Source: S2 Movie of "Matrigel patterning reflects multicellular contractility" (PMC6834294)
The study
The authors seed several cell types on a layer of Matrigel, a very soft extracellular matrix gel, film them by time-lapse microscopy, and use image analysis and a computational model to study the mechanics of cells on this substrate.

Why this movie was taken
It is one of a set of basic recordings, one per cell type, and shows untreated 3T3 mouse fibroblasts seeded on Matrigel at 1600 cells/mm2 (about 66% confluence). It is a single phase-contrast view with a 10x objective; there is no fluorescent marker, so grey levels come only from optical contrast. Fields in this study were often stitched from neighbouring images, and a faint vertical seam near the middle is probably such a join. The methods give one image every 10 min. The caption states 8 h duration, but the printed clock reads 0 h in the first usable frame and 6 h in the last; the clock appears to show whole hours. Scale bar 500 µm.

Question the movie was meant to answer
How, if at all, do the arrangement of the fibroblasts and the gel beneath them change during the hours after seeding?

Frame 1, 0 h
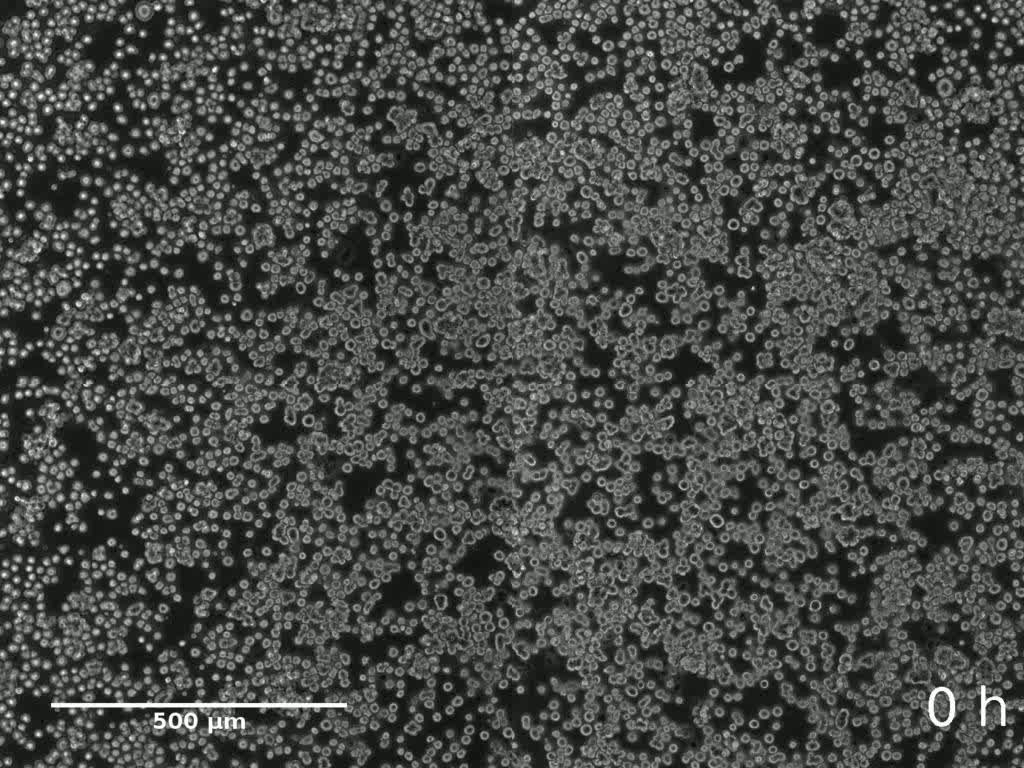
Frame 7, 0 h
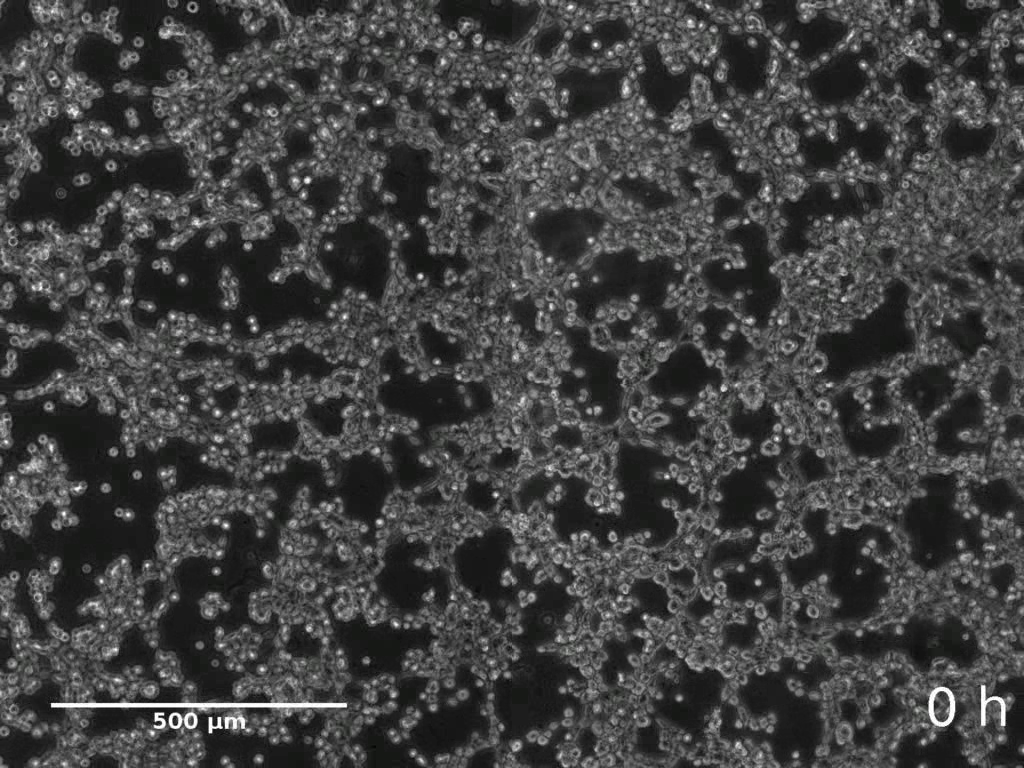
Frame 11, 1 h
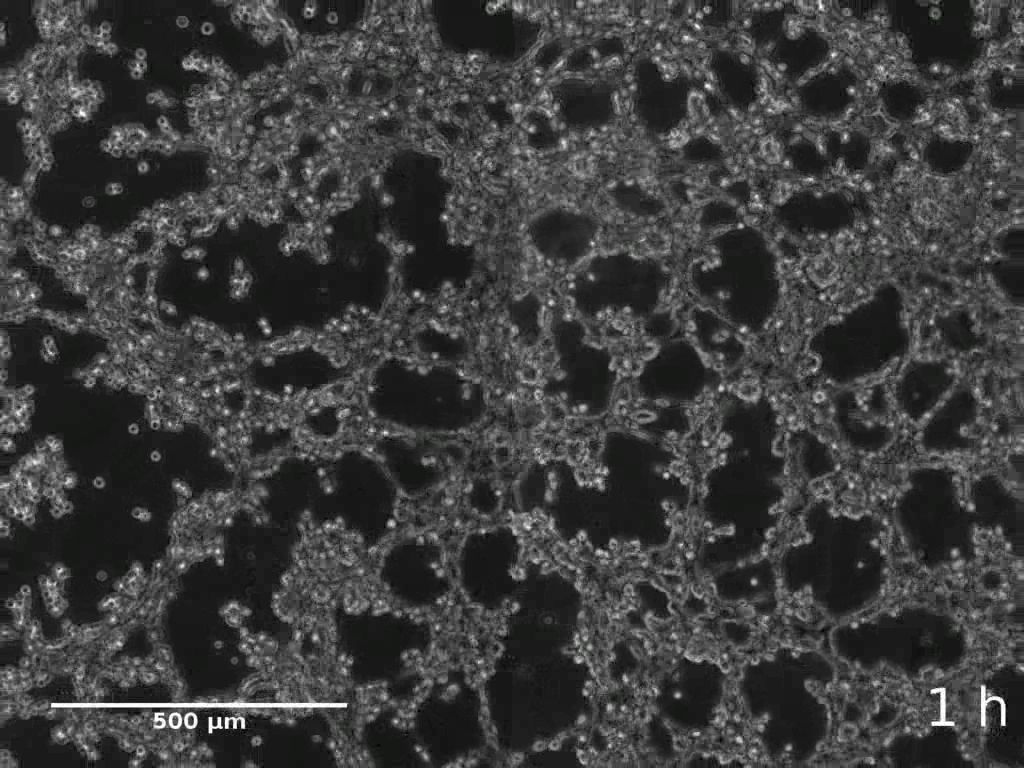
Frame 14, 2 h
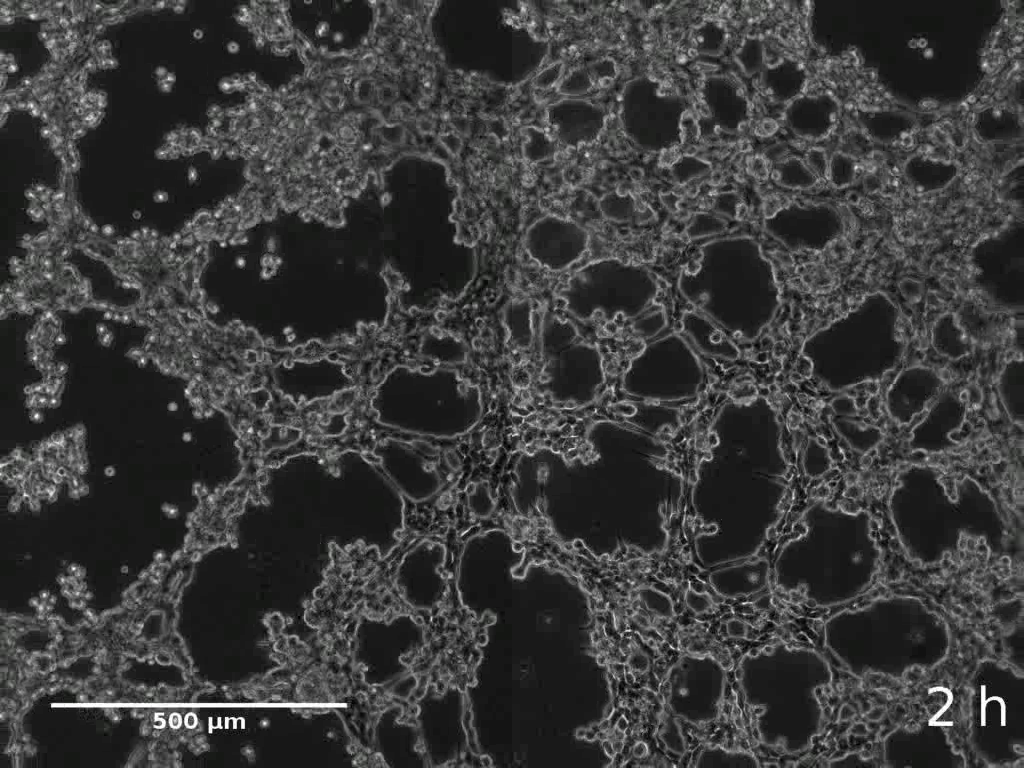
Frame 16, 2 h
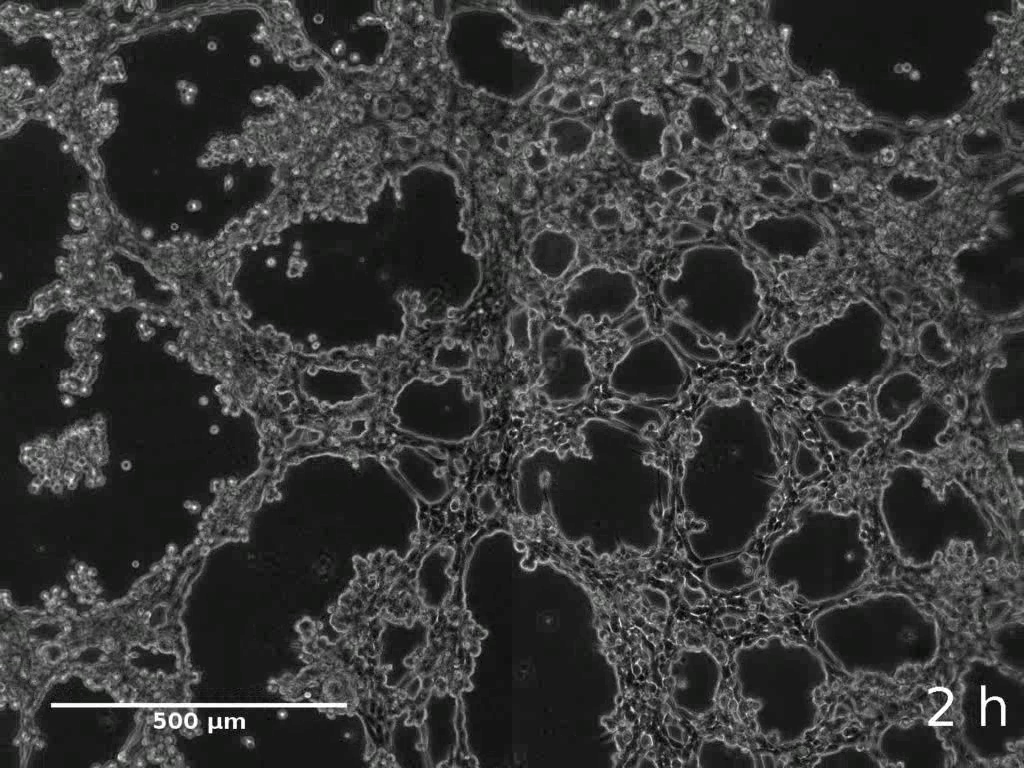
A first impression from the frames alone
A faint ghost ring, perhaps a dead cell or debris, rides the gel as fast as living neighbours. A pale ring without the bright body of a live cell holds nearly the same position from about frame 2 to 5. It starts to move around frame 7, at roughly 10 µm per image, and reaches about 30 µm per image by frames 13 to 17. A bright cell ahead of it in the same gap moves at a similar or slightly lower rate. If the ring is a dead cell, empty membrane or debris on the gel, it cannot crawl or contract, so it would be a better passive tracer than the loners and doublets in the notes. It would also give a direct readout of when the gel starts to move. Its position and pace are seen in the frames; its non-living nature is inference from faint contrast.

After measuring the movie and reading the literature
Out-of-focus speck rides the moving gel
A faint ring that looked like a dead cell is a small, pale particle seen out of focus and probably carried along with the cells near it, much as the source paper already shows by tracking features in the gel.

Fibroblasts on soft Matrigel pull the gel into cords and holes open between them. The first reader picked a pale ring in one hole, took it for a dead cell or debris, and proposed it as a passive marker of gel motion.

What could not be tested comes first. There is no viability dye, no depth information, and almost no visible gel texture under the ring, so its identity and its attachment to the gel are inferred from one particle.

What is seen: the ring can be followed over frames 2-17, until it meets the lower cord. It creeps at 2-3.5 µm per image to frame 7, moves at 9.5-14 µm to frame 11 and at 32-34 µm by frames 13-15. Motion predicted from nearby features agrees in x (234 against 228 µm) but not well in y (32 against 76), a 44 µm miss. The same test on seven other gap objects misses by 10-53 µm, median 14, so the ring is second worst of eight. My first summary leaned on an x-step correlation of 0.99; a distant cell gives the same value, so that number shows only shared acceleration. Better evidence is that the ring's y steps follow its two nearest neighbours (0.88-0.91). Carriage by the contracting layer is likely, but the ring is not shown to be a better tracer than loners.

The 'ghost' look is probably optical. In frames 2-3 the object is a compact spot. Its outline doubles in radius in frames 5-11 and shrinks again at 12. The second pale ring in the hole also shrinks at that frame (2 of 2). Of four bright comparators, two change clearly with it, one partly and one hardly, and a field-wide census supports the focus change only in part. The body is smaller and dimmer than a healthy neighbour, which slightly favours debris or a dying cell; a live round cell remains possible.

As a timer of gel onset the ring adds little, since neighbours accelerate with it and motion before frame 7 is not zero.

The main idea is already in the source paper: it states co-movement of cells and matrix and tracks features inside a hole in Fig 1C. I followed one isolated ring in S3 whose positions at 5 and 10 h lie within about 0.02 of the panel of one plotted track. The paper therefore probably used such a particle itself. Embedded beads in Matrigel under endothelial cells give a cleaner version (PMC6327038). What is left is an ordinary, single example with a focus effect in its description.

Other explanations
1. Live, rounded cell carried passively: about 0.4. For: cells are round at this stage and focus alters their look. Against: dimmer and smaller than the loner in every focus state. Motion cannot separate this from debris.
2. Slipping or crawling relative to the gel: about 0.12. For: 44 µm y miss. Against: one-sided fit near a cord is prone to such error; doublet C, a multi-cell object, misses by 53 µm.
3. Floating above the gel: about 0.05. Against: stepwise timing and direction follow the nearest objects. Not excluded by any z measurement.
4. Dust or a fixed optical ring: under 0.01; the ring moves about 240 µm. One stationary faint ring at (251,555) stays within 1 px over frames 8-24 (weak match, 0.45-0.56, after frame 11), so the tracking can show rest.
5. Stage drift: under 0.03; left and right thirds move in opposite directions for most of frames 7-19.
6. A real change of the particle (swelling, then shrinking) instead of focus: about 0.15; a second ring shrinking at the same frame argues against it.

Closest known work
PMC6834294 (source, opened): same assay and principle, isolated features in holes followed as markers of gel motion; tracks are plotted for A431, not 3T3, and in the passages read their living state is not tested. PMC6327038 (opened): fluorescent microspheres embedded in Matrigel, imaged as endothelial cells deform and recruit it, with limited recoil after lysis; short, random bead paths on crosslinked gel. That is a bead control of the kind the first reader asked for, in another cell type. What is left as new: only one untested particle in the 3T3 movie. Other searches gave nothing closer; those hits were seen as openings only.

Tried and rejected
Affine field over nine objects: errors up to 54 µm for ordinary objects, 51 µm for the ring. x-step correlation as proof of shared gel motion: not specific. Centroids in frames 16-17: biased by the cord. Automatic many-object test: S2 r(x) 0.88 and 0.86, r(y) 0.64 and 0.67, residuals 7-12 µm against motions of 14-28 µm; it mixes objects and includes the fixed ring; S3 n = 4 per window with r from -0.75 to 0.97, uninformative; S1 n = 0. S3 'top' ring lost (correlation 0.22). S2 speck not trusted after about frame 30 (jumps). Field-wide focus census: only partly supportive.

